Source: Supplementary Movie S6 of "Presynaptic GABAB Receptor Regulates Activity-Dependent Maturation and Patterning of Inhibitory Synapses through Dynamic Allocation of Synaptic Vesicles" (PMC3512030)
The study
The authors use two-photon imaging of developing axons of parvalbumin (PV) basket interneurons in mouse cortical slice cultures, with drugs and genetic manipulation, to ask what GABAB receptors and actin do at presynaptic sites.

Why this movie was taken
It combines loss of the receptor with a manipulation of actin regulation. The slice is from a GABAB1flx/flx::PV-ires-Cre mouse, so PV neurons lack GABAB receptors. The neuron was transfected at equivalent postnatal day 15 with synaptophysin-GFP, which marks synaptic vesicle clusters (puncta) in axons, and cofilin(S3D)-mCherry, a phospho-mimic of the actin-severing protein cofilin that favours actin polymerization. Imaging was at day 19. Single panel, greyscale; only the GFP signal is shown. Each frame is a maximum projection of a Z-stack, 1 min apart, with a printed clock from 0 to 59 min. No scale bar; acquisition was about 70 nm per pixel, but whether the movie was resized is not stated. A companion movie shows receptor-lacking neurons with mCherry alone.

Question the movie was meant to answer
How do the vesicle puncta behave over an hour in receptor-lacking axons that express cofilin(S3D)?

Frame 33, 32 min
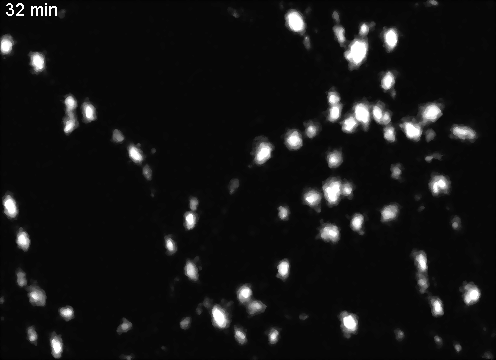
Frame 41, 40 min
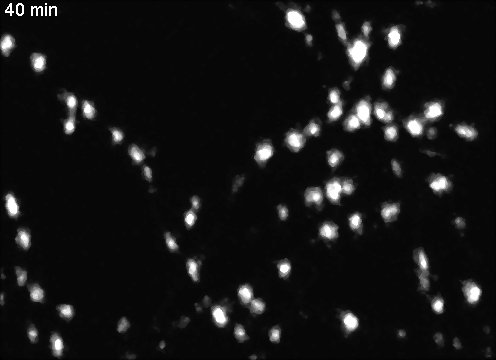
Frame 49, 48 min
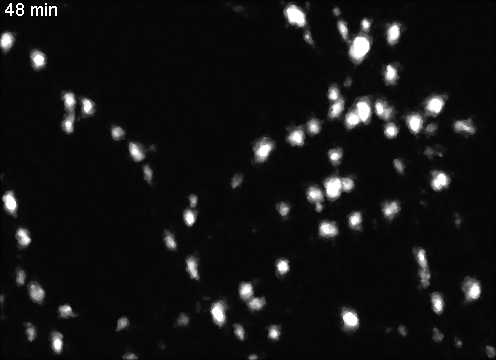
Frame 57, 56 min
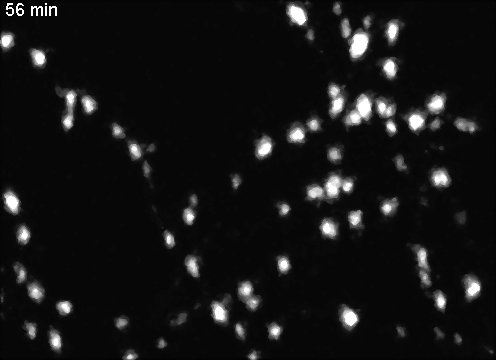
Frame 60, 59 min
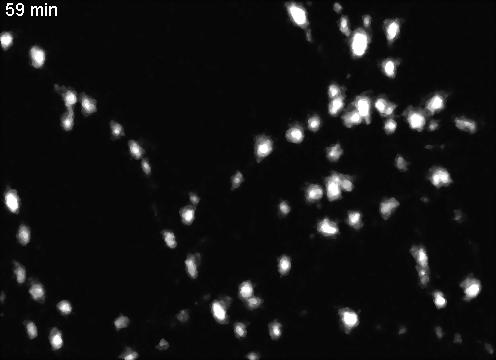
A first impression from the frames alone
One established bouton slowly loses vesicle protein and loosens while its neighbours persist. The bouton starts as a compact bright ellipse and ends as a dimmer, elongated or two-part cluster at the same place. By the notes' measurement it falls to about two thirds of its starting signal relative to the field, mostly after 30 min. The bright pair next to it stays bright, so uniform bleaching does not explain the loss. Gradual decline with loosening suggests that vesicles are leaving an anchored site, which could be an early stage of bouton weakening despite cofilin(S3D). Slow tilt or depth drift at this edge of the tissue remains a real alternative.

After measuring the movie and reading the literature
One bouton dims; cause cannot be told
One nerve-terminal cluster at the edge of the field loses about 40% of its projected signal in an hour, but a few other bright clusters lose as much behind display saturation, so this movie cannot tell emptying of the terminal from a shift of the tissue in depth, and size changes of this kind are already described for inhibitory boutons.

What cannot be tested comes first. Telling vesicle loss from axial movement needs the z-stack and the mCherry channel; this movie has neither, so the cause stays open.

What is seen: one bouton, at the far right of the dense group, dims. Its tracked synaptophysin-GFP falls to 0.57 of its start, with frame noise near 5%. The fall begins early, is steepest between 34 and 46 min and then slows. The clipped field median falls about 10%, so uniform bleaching is not enough.

Loosening is weak. The cluster lengthens by 5% and narrows by 9%; fits that ignore saturated pixels find two parts from the first frames, the left fading more. Clipping alone does not make the early form.

The contrast with neighbours is not established. The bright pair is saturated throughout and would look steady either way. Fits to unsaturated flanks put it at about 0.7 and 0.8, and 7 of 44 bright boutons below 0.7. These fits assume a Gaussian and shift by up to 0.2 with the frames sampled.

Several losers lie in the same upper-right corner (p=0.004 without this bouton), where the tissue moves most. But I chose that corner after seeing the map; corrected for that, p=0.09, and the general spatial test gives 0.17. Of five boutons elsewhere that moved as far, only one lost as much, and the corner boutons do not share one time course. I therefore hold regional signal loss (47%) and net vesicle departure (46%) as nearly equal. A small new punctum nearby does not mirror the bouton minute by minute.

Repeats are weak. Of four similar cases flagged in other movies, one is a clock artefact and one recovers; one in the cofilin(S3A) movie fades and one in wild type is marginal. The S3D and receptor-lacking movies have none. One cell per condition permits no claim about genotype.

The paper shows this bouton, unmarked, in Figure 7D, already fainter at 30 min. Its score counts only puncta that vanish. Figure 1F reports boutons that shrink and lose syn-GFP, and PMC3693093 reports large volume fluctuations of persistent inhibitory boutons. Even if the loss is real, only the genetic setting is new. The useful caution is about method: saturated display and presence/absence scoring can both hide graded loss.

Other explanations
(1) Net departure of vesicle protein from this bouton, as an ordinary fluctuation: about 46%. FOR: low even in its corner; its late step is not shared by all corner boutons; minute-scale fluctuation uncorrelated with the two closest boutons (r -0.07, -0.01); left part falls more than right; width does not grow. AGAINST: its final ratio is matched by at least 2 boutons nearby; no volume marker, no z-stack, no recipient shown; the uneven fall of two parts could also come from depth. (2) Transfer to the small punctum that appears after about 24 min: about 5%. FOR: box signal rises from about 3,000 to 10,000 while the bouton loses about 18,600. AGAINST: detrended r -0.13; it lies nearer the pair; faint packets are there from frame 3. (3) Uniform bleaching or clipping alone: about 2%; the clipped field median falls only about 10% and several peers rise. Early weakening of an anchored synapse is a subset of rival 1, untested; against it, the fall slows after 46 min and the bouton persists to the end.

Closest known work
Nearest: PMC3693093 (opened passages): persistent GABAergic boutons in hippocampal slice cultures show large volume fluctuations over tens of minutes to hours, uncorrelated between neighbours, with occasional merging and splitting. Differs: GAD65-GFP volume label, 3D signal, no cofilin manipulation. PMC3512030 (source, opened): Fig 1F shrinking boutons in basket cells without receptor loss or cofilin. PMC2908741 (opened passages): SypI-GFP vesicles shared among hippocampal terminals, about 4% of pool per minute, continuous fluctuation at stable synapses. PMC7578807 and PMC3362565: abstracts only. What would be left as new is only the setting: one such bouton in a receptor-lacking, cofilin(S3D) axon.

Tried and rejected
Fixed masks after global registration: rejected, drift is not rigid and boutons left their masks. Linear tilt fit: small coefficients, inconclusive. Saturation as sole cause of shape change: not reproduced. Transfer to the small punctum: no minute-scale anticorrelation. Shared focus flicker: r 0.35 with the dim punctum at 458,233, near 0 with closest boutons. Regional dimming as proven: withdrawn, corrected scan p=0.09. Repeat in Movie 3 at 67,29: clock overlay. My earlier statement that boutons outside the corner that moved as far kept their signal is narrowed: 1 of 5 did not. The tracker also detects a punctum that falls and recovers (437,311) and one that vanishes (60,95).

